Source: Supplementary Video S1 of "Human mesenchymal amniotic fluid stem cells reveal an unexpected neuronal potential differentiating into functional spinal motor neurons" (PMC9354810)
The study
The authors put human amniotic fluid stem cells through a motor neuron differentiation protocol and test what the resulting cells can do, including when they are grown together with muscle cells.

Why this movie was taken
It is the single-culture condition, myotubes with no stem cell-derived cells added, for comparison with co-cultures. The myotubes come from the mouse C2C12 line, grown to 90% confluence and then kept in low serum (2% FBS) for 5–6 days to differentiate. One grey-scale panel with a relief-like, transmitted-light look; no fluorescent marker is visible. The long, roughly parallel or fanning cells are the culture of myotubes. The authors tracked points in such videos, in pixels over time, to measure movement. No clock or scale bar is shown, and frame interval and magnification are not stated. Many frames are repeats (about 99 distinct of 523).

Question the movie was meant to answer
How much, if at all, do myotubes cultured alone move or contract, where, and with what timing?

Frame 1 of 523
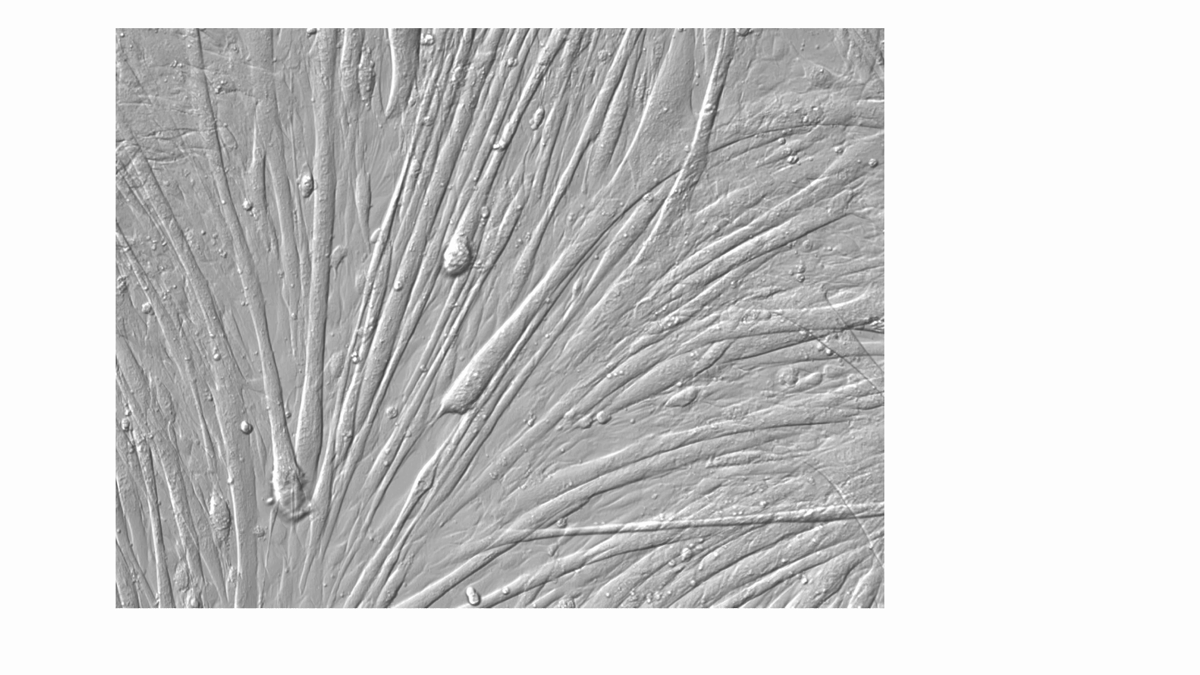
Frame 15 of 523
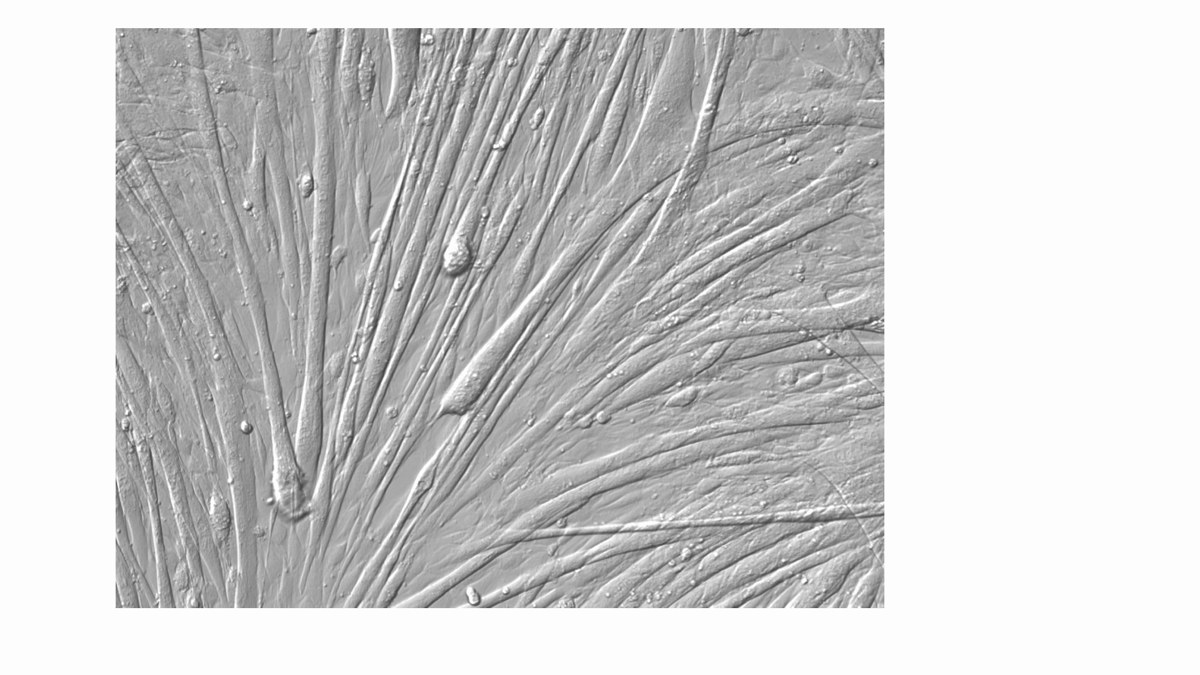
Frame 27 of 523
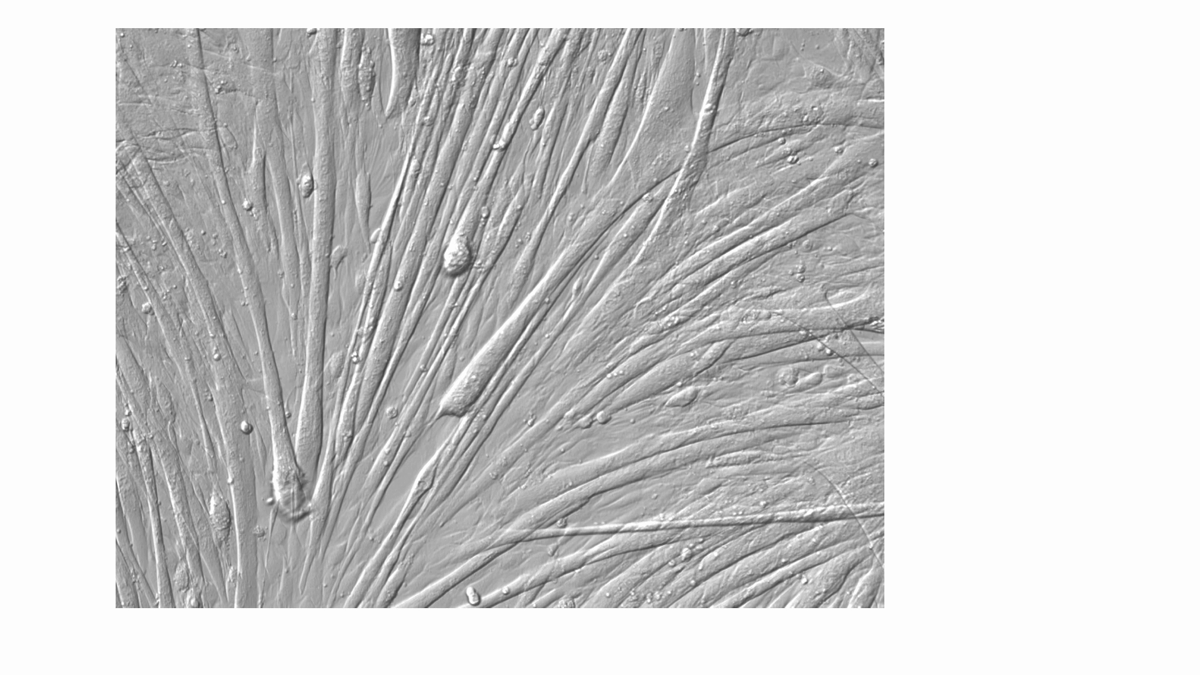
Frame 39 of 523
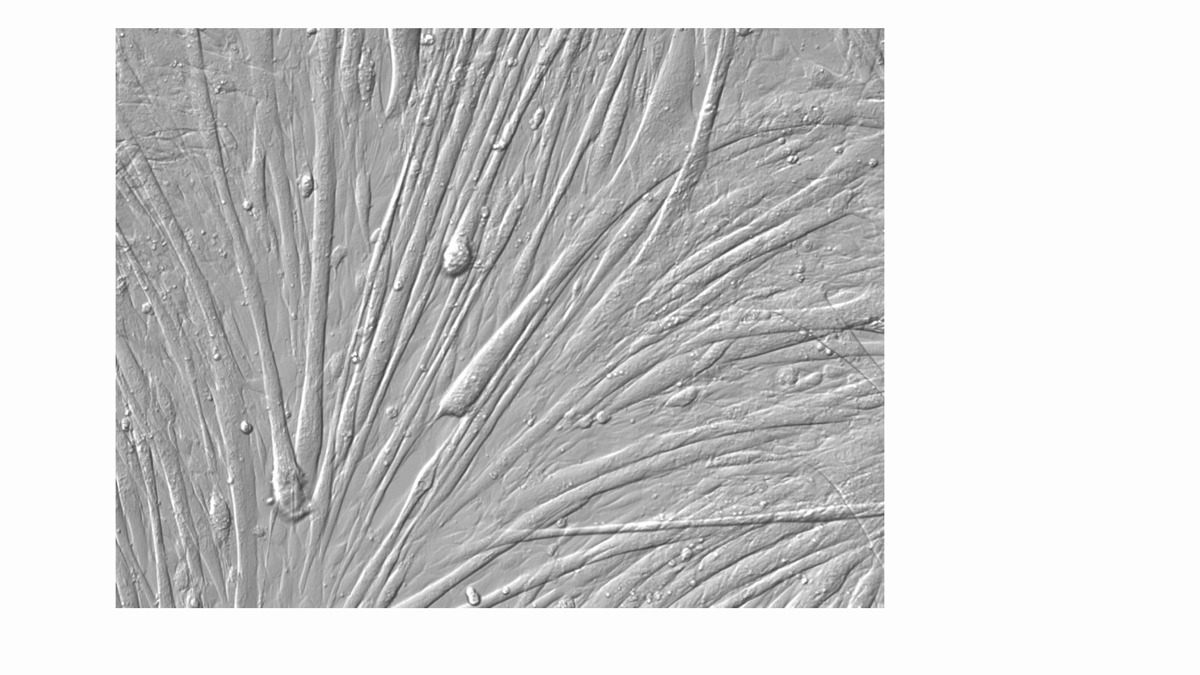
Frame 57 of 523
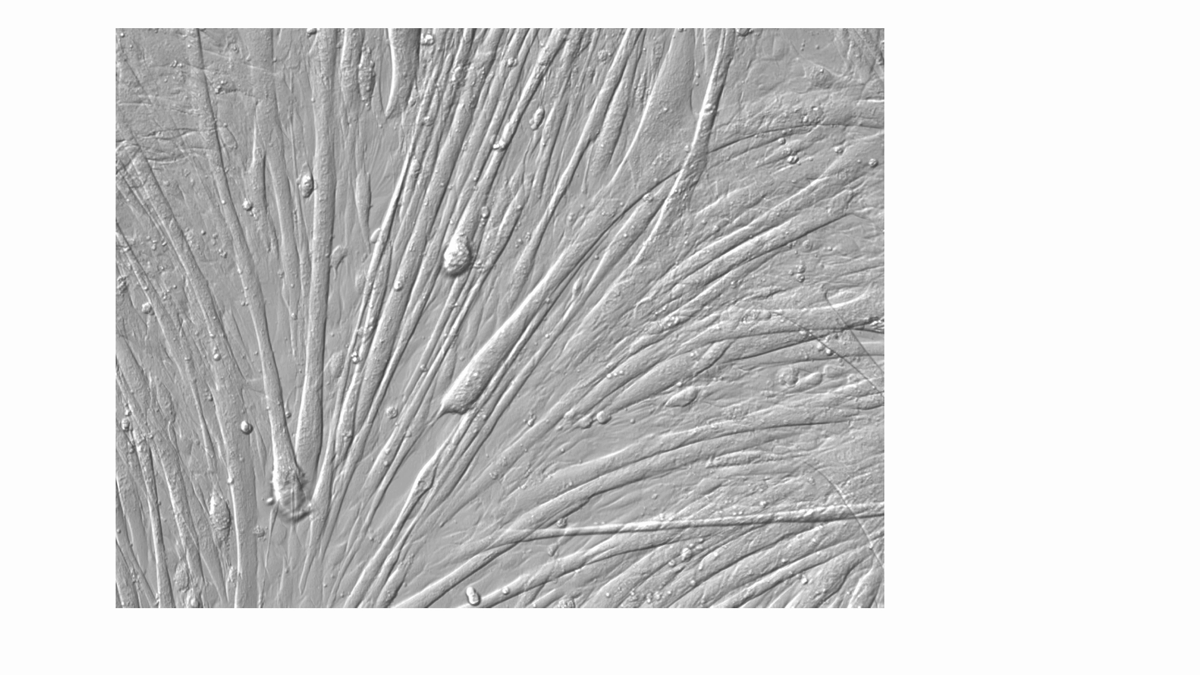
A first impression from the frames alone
The muscle-only baseline contains rhythm, so rhythm alone cannot report innervation. The control culture is not fully quiet: one cell moves regularly while the rest of the field holds still. Points tracked on the swollen tip would score clear periodic movement, and points on almost any other cell would score none, so the result depends strongly on which points are chosen. How many cells move, how far, and whether they move together would probably be better evidence of nerve-driven activity than the presence of periodic motion.

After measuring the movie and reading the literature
Muscle cells beat rhythmically with no nerves present
In the one muscle-only movie, a single forked strip of muscle beats ten times while the rest of the field barely moves, and its beat is as regular as that of the nerve-muscle movie, so a regular beat by itself cannot show that nerves are in control.

What cannot be tested comes first. There is one movie per condition, no clock and no receptor blocker, so neither the cause of the beat nor its frequency among control cultures can be settled here.

What is seen is clear. In the muscle-only culture, one strip ending in a swollen tip contracts ten times in 85 distinct frames, with a mean interval of 8.85 and a spread of 2.7%. On an unselected grid, 7 of 108 points move more than 0.3 px; all lie on or beside this strip and follow its beat. The strip shortens by 1.4% between tip and upper arm, so it contracts within the view. Stage motion and looping are excluded. Two corrections to the first reader: the strip forks and may be more than one cell, and 11 further grid points follow the beat below 0.3 px, so the rest is nearly, not perfectly, still.

The co-culture also beats regularly, eight times, with a spread of 3.5%. Regularity thus fails to separate the two movies. Amplitude and extent do separate them: 3 of 108 points against 99 of 100 move more than 1 px. The pace is similar but not equal; the control is about 10% faster (p = 0.0003 over beats), assuming equal acquisition rates. That speaks against a strict common pacemaker, and also gives no support to 'high frequency' as a feature of innervation in these two movies.

The reader's proposed replacement, counting cells that move together, is not supported. Nearly all co-culture motion is one mode shared by 98% of tiles. A few strong contractors dragging a sheet could produce it; this is an inference.

The paper reports very weak activity and small movements in muscle alone, and rests its case on displacement, contact dependence and receptor staining rather than rhythm. Its plotted control trace shows a few isolated spikes, not ten even beats. The movie therefore does not overturn the paper's displacement claim; it shows a regularity that the paper does not mention.

The general lesson is already published. C2C12 and primary myotubes without neural cells contract spontaneously and ignore curare, while their co-cultures stop (PMC6425454). Engineered muscle twitches at statistically similar frequency and amplitude with or without motor neurons until curare is added (PMC4605379). One opened study found no contraction in aneural human myotubes (PMC7599749), so this baseline must be measured each time. New here are only the measurements of these two movies.

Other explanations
1. Stage vibration, focus pulsing or compression: under 2%. Tested: 101 of 108 grid points stay below 0.3 px, and global drift is at most 0.08 px.
2. Looped clip: under 2%. Tested: no repeat at zero difference; intervals vary 8.45-9.25.
3. Passive pulling by a cell outside the field: about 4%. Tested: both tip-to-arm distances shorten each beat, so contraction lies at least partly inside the field. Against certainty: both arms leave the frame.
4. Autocrine acetylcholine drives the beat (a nerve-free sub-case of the best explanation): about 25%. Not testable here. Two opened papers found curare without effect on muscle-only twitching; one of them cites an earlier report in favour.
5. The co-culture beat is also muscle-intrinsic, enlarged by medium, age or sheet detachment: about 35%. Not testable from the movies. Against it: the non-contacting culture in Fig. 4C stays low, and the two intervals differ by about 10%.

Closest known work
Nearest, passages read: PMC6425454. Primary and C2C12 myotubes with neural stem cells: curare stopped co-cultures within 5 s but had no influence on spontaneous contraction without the neural cells. Same biology and same lesson; differs in substrate and in having the drug test.
PMC4605379 (passages read): engineered muscle with and without motor neurons, n = 3 per condition. Spontaneous twitch frequency and amplitude did not differ significantly (means tended higher in co-culture); curare separated them. Primary cells in 3D, force readout.
PMC8699767 (passages read): C2C12 in serum-free triculture medium, based on motor neuron medium, formed spontaneously contracting myotubes.
PMC7599749 (passages read): no contraction in aneural human myotubes; a counter-example, so the baseline varies.
PMC1474771 (Bandi 2005): not available to open; known only through its citation.
Left as new: only the measurement of these two movies (one strip, ten beats, regularity equal to the co-culture's).

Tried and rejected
Loop or splice: none. Drift: negligible. Second visibly beating cell in the control: none among 108 grid points. Propagation along the control strip: no lag resolved. 'Same pace' in both dishes: rejected in strict form, 10% difference. Phase-randomised correlation null: reached 0.16 for the control and 0.69 for the co-culture because the signal is narrow-band, so correlated-area figures are not relied on; grid tracking replaces them. Dense flow smooths motion over about 38 px, so its area figures (1.1% and 99% above 1 px) are supported by point counts instead. Converting frames to seconds: not possible; Fig. 4C's axis of about 84 s resembles the 85 distinct frames, but no link is shown.

